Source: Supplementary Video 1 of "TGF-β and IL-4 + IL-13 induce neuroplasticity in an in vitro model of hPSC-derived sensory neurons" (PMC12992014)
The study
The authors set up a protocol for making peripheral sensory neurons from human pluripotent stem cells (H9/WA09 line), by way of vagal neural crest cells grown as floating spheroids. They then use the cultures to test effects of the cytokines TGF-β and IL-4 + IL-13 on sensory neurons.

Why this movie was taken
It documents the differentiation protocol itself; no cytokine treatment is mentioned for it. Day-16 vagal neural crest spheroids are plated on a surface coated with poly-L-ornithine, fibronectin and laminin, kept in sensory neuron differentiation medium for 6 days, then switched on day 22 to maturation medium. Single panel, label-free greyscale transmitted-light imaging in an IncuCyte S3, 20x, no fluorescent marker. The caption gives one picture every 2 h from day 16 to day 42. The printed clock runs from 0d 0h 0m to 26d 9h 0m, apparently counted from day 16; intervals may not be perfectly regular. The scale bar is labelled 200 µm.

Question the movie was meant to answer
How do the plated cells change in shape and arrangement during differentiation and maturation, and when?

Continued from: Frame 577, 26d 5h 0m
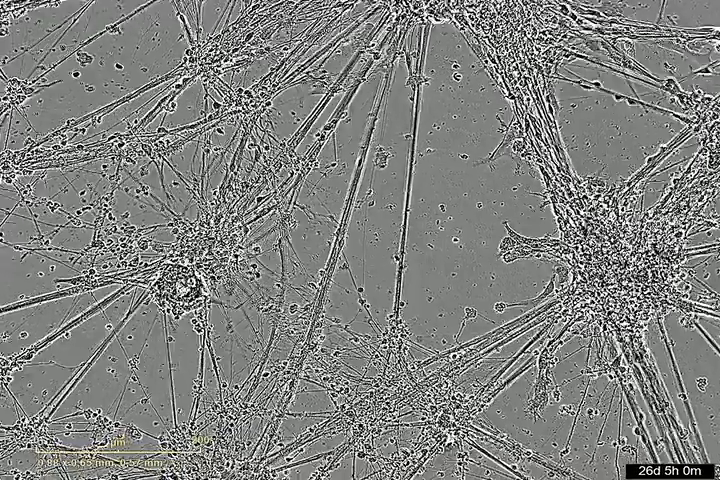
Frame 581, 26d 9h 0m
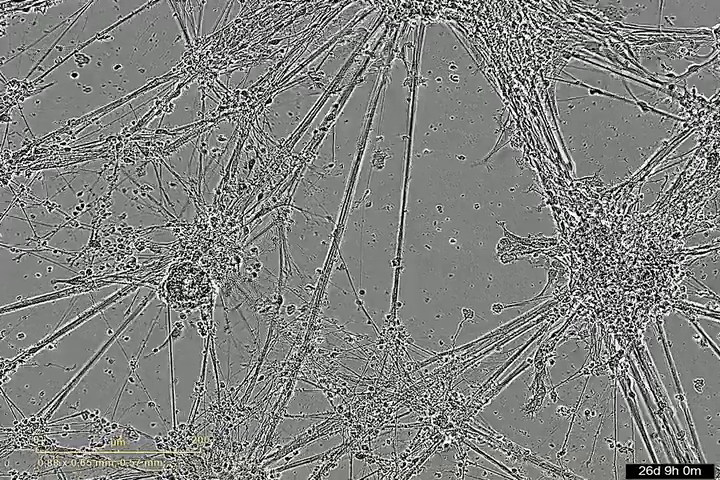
The network has settled into slow remodelling under tension, and these last four hours add little. The left-hand mound creeps about 13 µm, mainly sideways toward the middle of the network and only about 4 µm toward the sheet above, while the sheet, the central cable's foot and the hub stay within 1–2 µm. It keeps its sharp rim and lower tethers, so unequal actomyosin pull through its cables is probably shifting it as one cohesive body, as its sideways swing days earlier also suggested. The stalk on the right-hand hub and its fan hold their grip, and the exposed parallel cables keep their layout.

Across the movie, the cells attached and spread within about 2 days, began clustering around 3–4 days, before the maturation medium, and formed corded hubs by about 7 days. Later compaction and cable lengthening continued that programme. The ganglion-like layout fits neuronal differentiation, but shape alone cannot show sensory identity or function.

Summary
Neural crest-derived cells build this ganglion-like network by balancing grip on the matrix against cell-cell cohesion and, probably, actomyosin tension. From rounded cells and clumps at 0d, the larger clumps spread within hours, thin processes crossed gaps by about 10–12 h, and connected islands covered most of the matrix by about 2d. From 3–4d, cohesion locally gained over grip: clusters condensed, with cell bodies moving in while some cells moved outward, although total bare matrix hardly changed. By 7d 6h, hubs were linked by cords and straight, probably fasciculated processes. From 9d, hubs merged, compacted and withdrew cell bodies from their bridges, while anchored cables persisted, and from about 13d more matrix lay bare. One cable lengthened from about 120 µm at 13d 23h to 290 at 17d 3h, 335 at 19d 21h and roughly 380 by 26d, so its growth slowed. Some links narrowed and were later rebuilt, so the layout stayed dynamic. After about 20d, remodelling was mostly slow, with the right-hand hub packing further. The view probably moved to another patch from 14d 0h until 15d 7h, and the apparent losses at 21d 2h 58m were defocus.

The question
The movie answers this partly. Shape and arrangement are clear: rounded cells (0d) become a spread sheet (by about 2d), then condensing clusters (4d 14h), corded hubs (7d 6h), and compact hubs joined by long parallel cables (26d 9h). Clustering began at 3–4d, culture days 19–20, before the maturation switch near 6d. No abrupt change followed that switch, though nothing was recorded between 5d 2h and 5d 21h, and without a culture kept in the first medium its effect cannot be separated from continuing differentiation. The frames from 14d 0h to 15d 6h show similar architecture elsewhere but must not be read as a time step. Neuronal morphology is strongly suggested; sensory identity and functional maturity are not shown.

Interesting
First, the central cable roughly triples in length as its upper hub retreats, without breaking, at about 2 µm per hour and later under 1. This could be towed axon growth rather than passive stretch; rat sensory axons can be towed far faster (PMC4532915). The lengthening is fairly certain, the mechanism only plausible. Blebbistatin, laser cutting and photobleached tubulin marks along the cable would test tension and added growth.

Second, the left-hand mound keeps a sharp rim for most of the time from about 17d and is hauled about 80 µm as one body between 21d and 23d, while adjoining cells stay loosely networked; the rim briefly softens near 23d 11h. It may contain more cohesive cells, a different lineage or a dying core. The shape and movement are clear, the cause very uncertain. Blocking the chemokine receptor CXCR4 stops human stem cell-derived sensory neurons clustering (PMC6176946), so a CXCR4 inhibitor would test attraction, and staining for BRN3A, ISL1, SOX10, N-cadherin and cleaved caspase-3 would separate the rest.

Third, flat, motile-looking cells persist to 26d, some fanning out at hub margins. They may be glial precursors or mesenchymal crest derivatives that anchor the network. Their persistence is fairly sure, their identity and role are guesses. SOX10, S100B and smooth-muscle actin staining, plus selective ablation, would test this.

